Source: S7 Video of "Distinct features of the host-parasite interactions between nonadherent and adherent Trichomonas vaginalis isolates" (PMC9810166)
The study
The authors compare two isolates of the parasite T. vaginalis, T1 and TH17, which differ in how they grow in culture. They use binding assays, electron microscopy and live imaging to follow how the flagellated trophozoites behave with human vaginal epithelial cells (hVECs, line VK2/E6E7).

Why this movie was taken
It shows T1 trophozoites, with no drug treatment mentioned, co-cultured with hVECs; companion movies show TH17 with the same host cells. It is a single-panel transmitted-light time-lapse (DIC is stated for related movies) with a blue overlay. The blue is probably Hoechst 33342, a DNA dye the paper uses to label trophozoites for live imaging, but this caption does not name it and the methods mention the green dye CFSE instead. Related movies were taken at 1 frame per 30 s; the interval and duration of this one are not stated, and no clock or scale bar is visible in the two frames checked.

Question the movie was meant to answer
How do T1 trophozoites move and behave around hVECs, and what contact, if any, do they make with them over time?

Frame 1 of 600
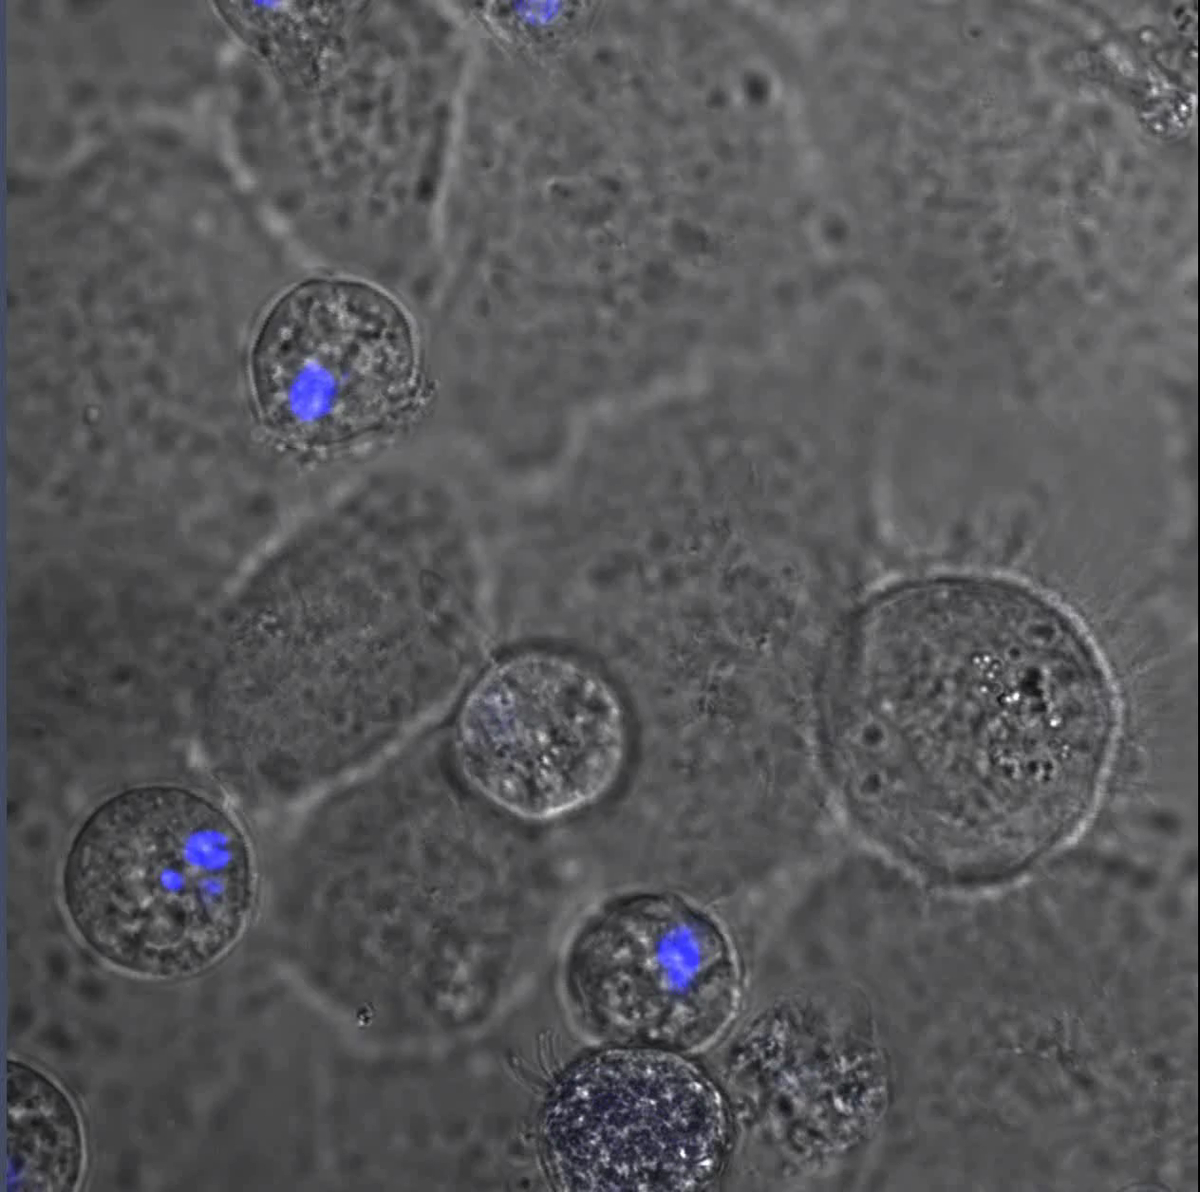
Two partners share this culture: a sheet of human vaginal epithelial cells, and T1 trophozoites of *Trichomonas vaginalis* living on its surface. In other work, the parasite swims with four anterior flagella and a recurrent flagellum along an undulating membrane. On touching epithelium it can settle through surface adhesins and become amoeboid, spreading against the host cell to feed and damage it. The movie asks whether T1 makes that switch, or keeps moving with only brief contacts.

At the start, the epithelium is spread thin, its cells meeting along faint, raised borders. One large, round cell fringed with fine radiating processes is probably an epithelial cell that has partly detached, its fringe being filopodia or retraction fibres. The smaller, granular round cells above the sheet are probably trophozoites. Several hold one compact labelled body, consistent with a DNA-stained nucleus; one holds several pieces, perhaps a multinucleate or dying cell, and others label barely or diffusely, so dye alone cannot settle identity. Fine filaments beside the densely granular cell look like flagella. None of these cells is clearly flattened into an amoeboid form, though one has a ruffled, granular edge. They overlie host cells, but a single transmitted-light view cannot show whether they are attached.

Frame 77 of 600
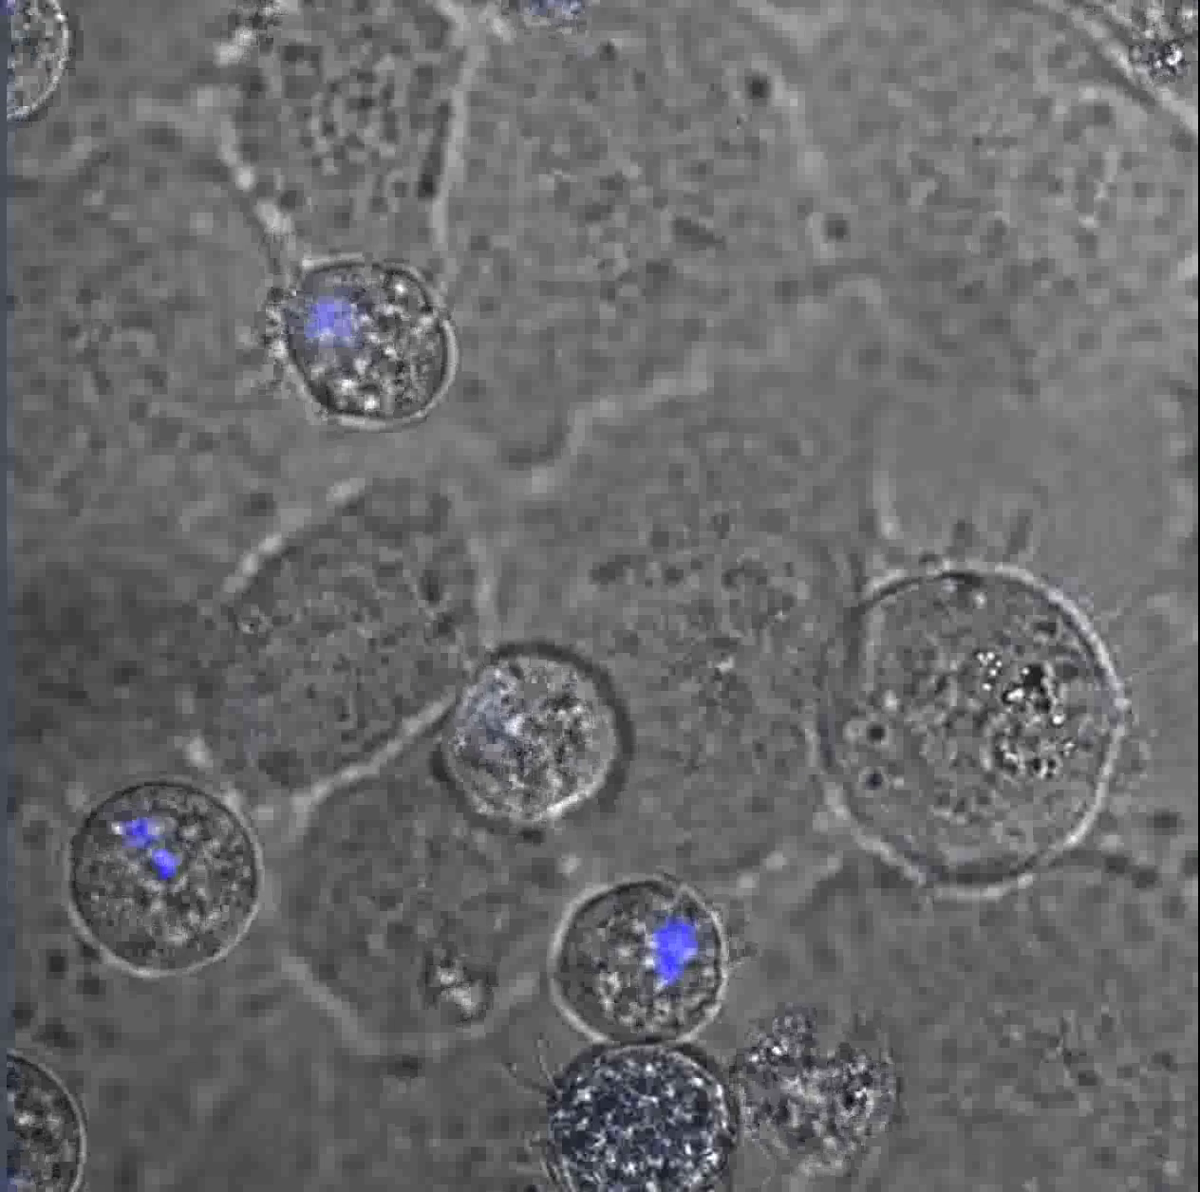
The probable trophozoites are swimming without getting anywhere. The ruffled cell spins steadily in one sense: its labelled nucleus travels round for about one and three-quarter turns in the first 50 or so frames, while the body circles within less than half its own diameter. It then stops, with nucleus and fringe beside a host-cell border. The granular fringe goes round with the nucleus, staying on the same side in most frames. In trichomonads the nucleus lies near the anterior end, where the flagella emerge, so the fringe is probably beating flagella too fast to be resolved, and beating on a loosely held cell would drive this circling. The nuclear label softens as the cell settles, probably because it has tilted.

The cell with several labelled bodies turns in the opposite sense, about half a turn in the first dozen frames and more slowly later, and its three bodies become two in view. Opposite turning argues against a shared current. Another round cell has entered at the field edge.

The host borders hold and no parasite has clearly flattened, so the spin's end could be adhesion or simply loss of thrust.

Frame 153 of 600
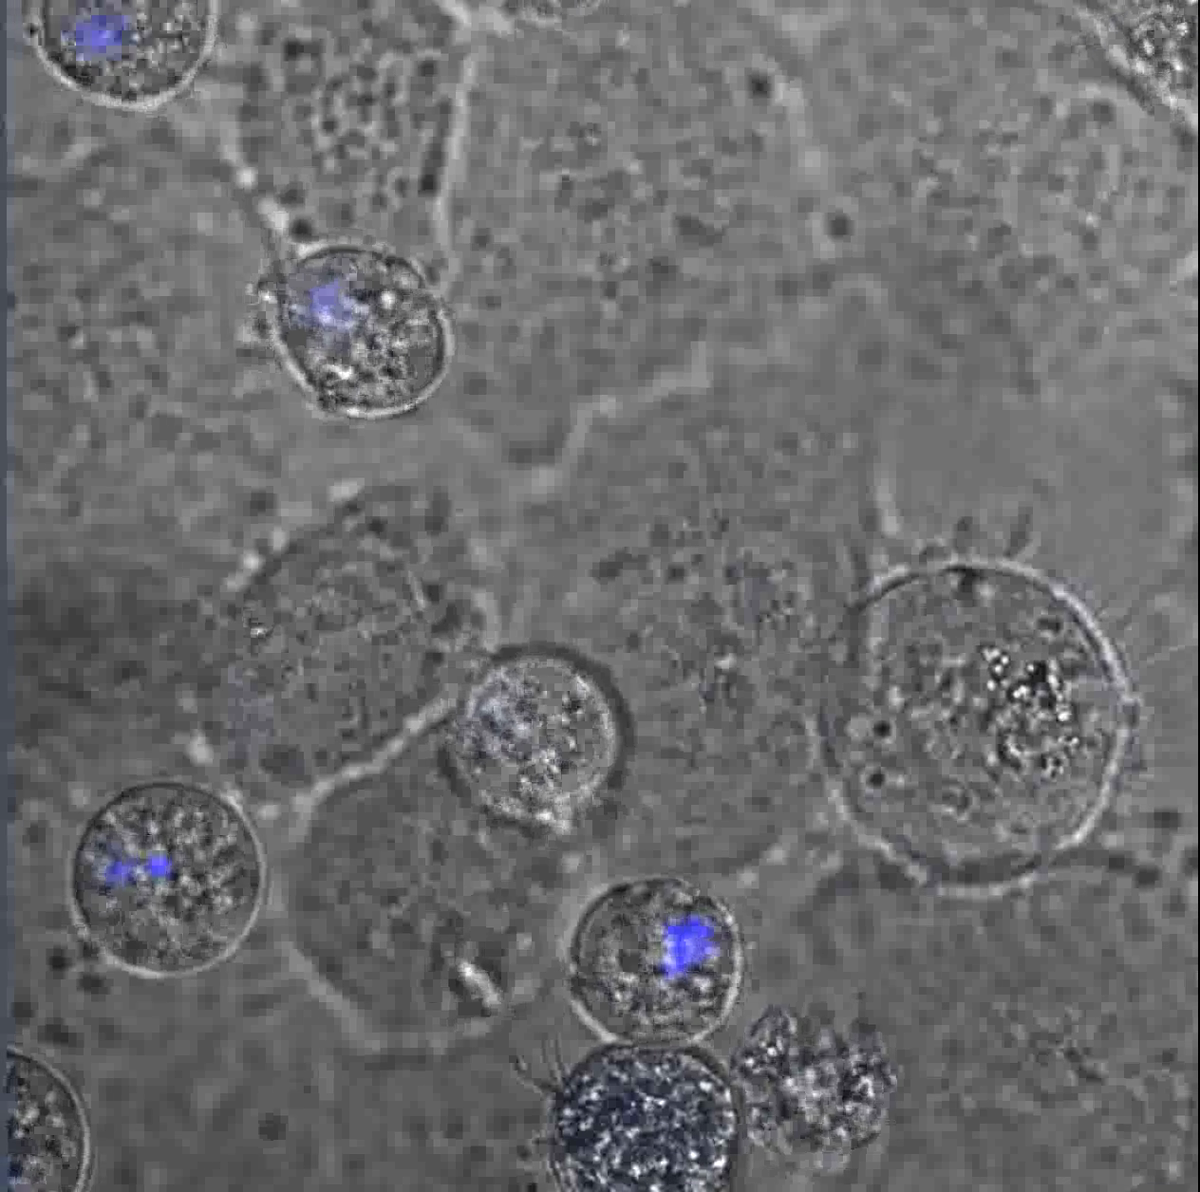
The parasites' behaviour now diverges, with some holding station while another keeps moving. The ruffled cell, already out of its spin, stays parked: its nucleus remains on the side facing the host-cell border while its fringe shifts and partly draws in. Such a held orientation suggests a firmer tether, perhaps adhesive membrane against the epithelium, or weaker flagellar thrust. The cell stays rounded and the contact plane is not visible.

By contrast, the newcomer moves farther into view near the field edge, its labelled nucleus disappearing and returning as though it rolls. The cell with two labelled bodies now turns slowly back the other way, and the lower cell shifts slightly while still touching its densely granular neighbour. That neighbour's fine filaments fan from one point like a flagellar tuft but hardly change posture, so they are stilled flagella or retraction fibres.

The central round cell pushes out a small, irregular protrusion late on, which could be a bleb or an early pseudopod. One host cell's upper border also becomes less distinct, but focus could explain that, so damage is not established.

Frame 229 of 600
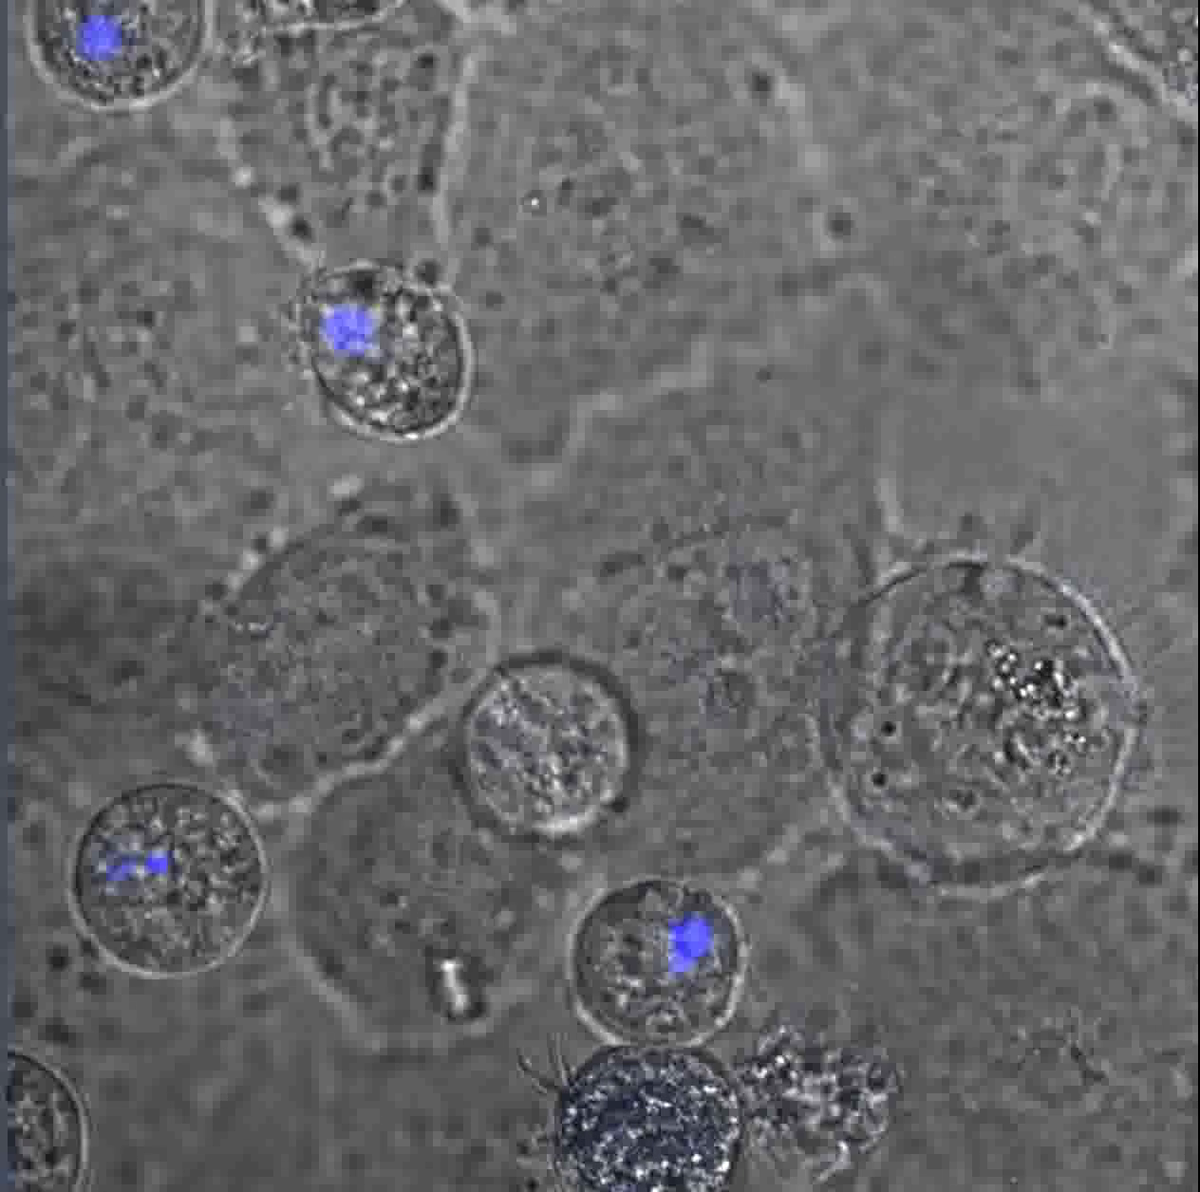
The T1 parasites' contact with the epithelium still looks loose and reversible. The ruffled cell holds its place and orientation for most of the interval, then slips away from the host-cell border by a fraction of its diameter, with its nucleus on the same side and its fringe reduced. This weakens my earlier suggestion of a firmer tether; weak adhesion giving way, or the cell pushing itself off, would both fit. Its label sharpens as it moves, so the nucleus has probably come back into focus.

The central cell has lost its protrusion and is smoothly round again, which favours a transient bleb over a pseudopod beginning to spread. The cell near the field edge rolls, its nucleus crossing over and back, while a granular round cell briefly enters the opposite edge and leaves, showing that not every cell is held. The two-body cell and the lower pair barely move. Host borders remain traceable, and no rounded cell has flattened.

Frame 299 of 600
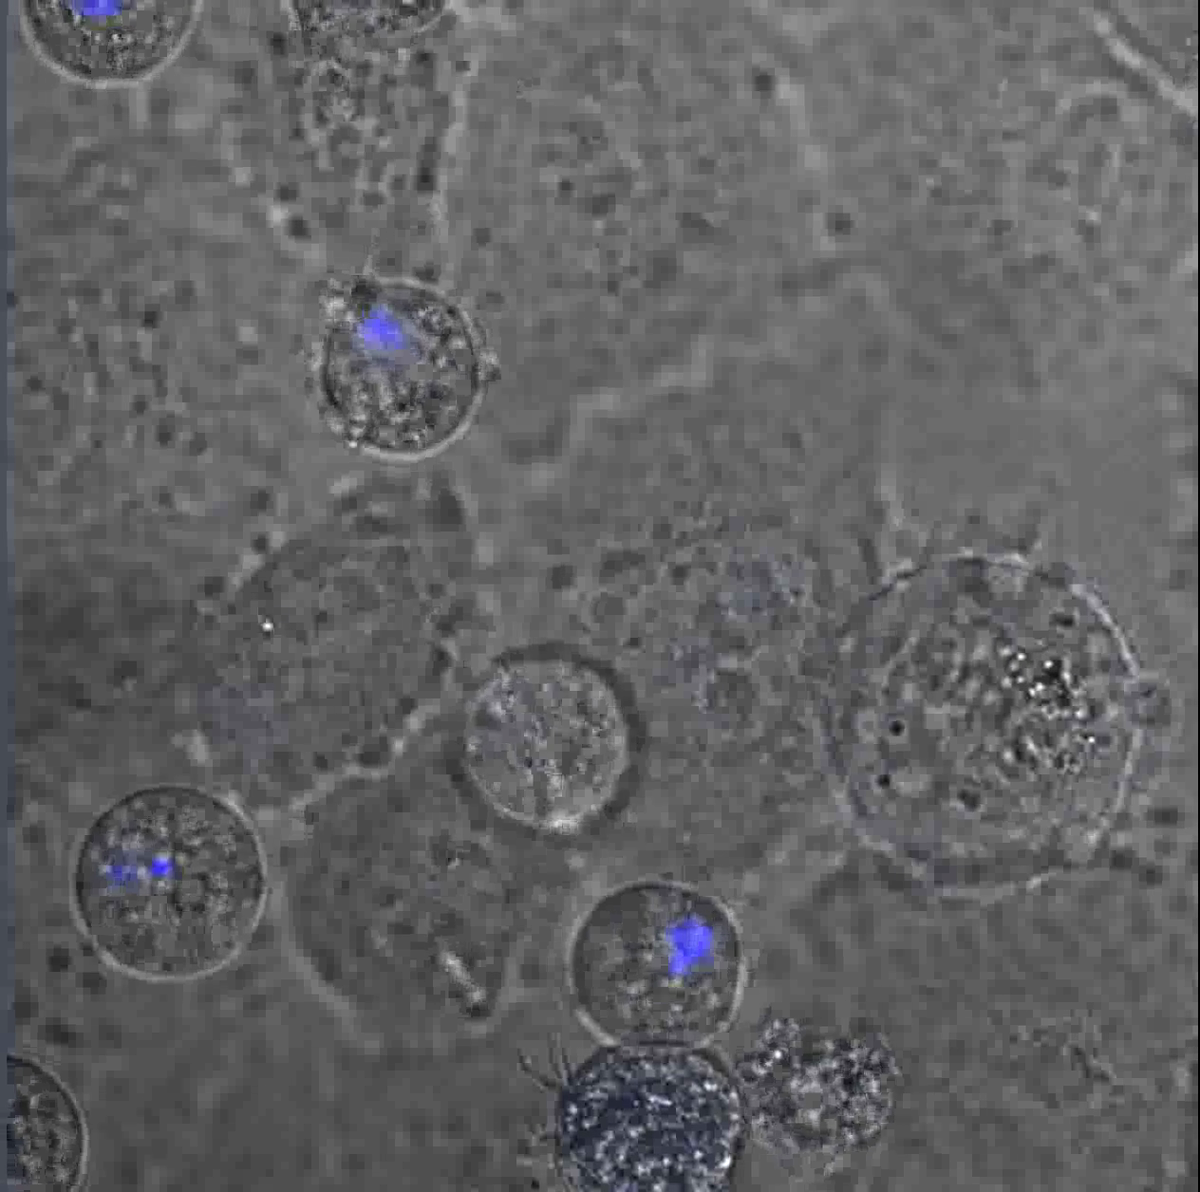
The epithelium shows its first subtle sign of stress as the parasite's hold on it loosens further. On the large fringed host cell, a small clear dome rises from the outer margin and grows, with a pale patch brightening under its upper rim; membrane lifting off the cortex as a bleb is the likely process, and no parasite lies on that spot.

The ruffled cell eases away from the host-cell border by a fraction of its diameter, changing from oval to nearly round with its nucleus still on the border-facing side. A dark body it had overlain stays at the border as the cell slides off, so it probably belongs to the host or the surface. Small knobs along the margin suggest local blebbing or ruffling, with no broad pseudopod. Its nuclear label softens again, probably through a slight tilt.

The cell at the field edge slowly moves out of view, while the two-body, central and lower cells hold position. The filaments beside the densely granular cell still keep their arrangement, so they are not beating. The host border the ruffled cell left looks fainter, possibly from focus.

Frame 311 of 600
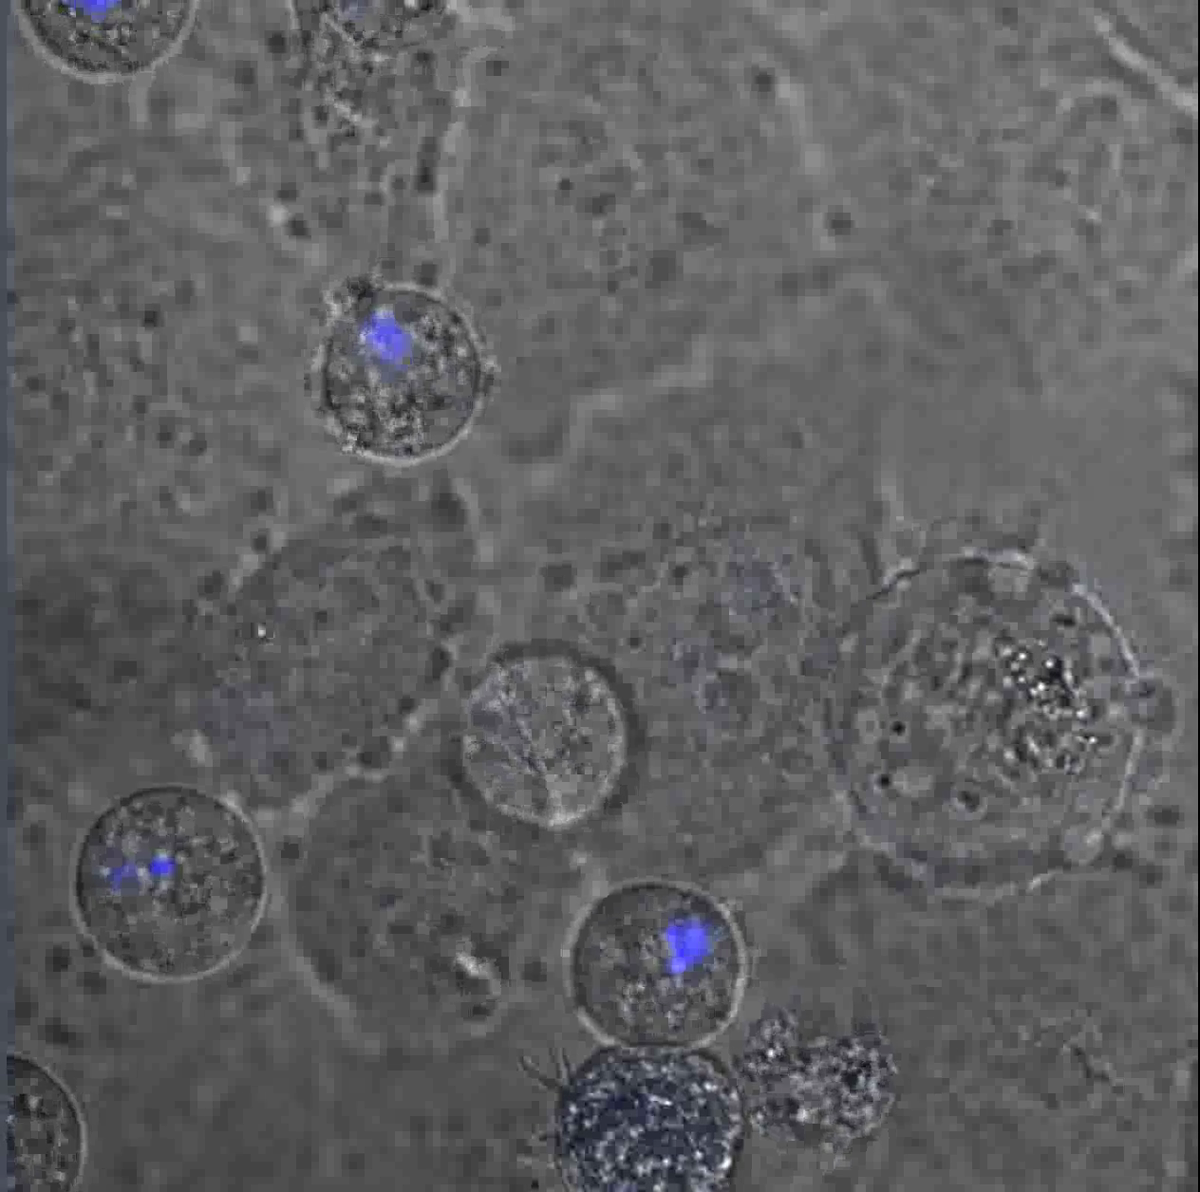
The probable trophozoites are nearly stationary over this short interval, yet at least one stays active inside. In the central round cell, granules and fine streaks shift progressively into lines converging on its lower margin, while its outline stays smooth and in place. This fits cytoplasmic flow or slow rotation, perhaps around an internal cytoskeletal structure such as the axostyle, though a small focus change could contribute.

The ruffled cell's drift from the host border has almost stopped. Its marginal knobs become less prominent and its nucleus keeps the same side, so the surface activity looks local and reversible, not the start of spreading.

The two-body and lower cells hold position and orientation. Such persistent rounding without swimming could mean quiet adhesion, but stressed trichomonads elsewhere form round pseudocysts with internalised flagella, sometimes multinucleate, so that remains possible. The visible host borders show no new retraction.

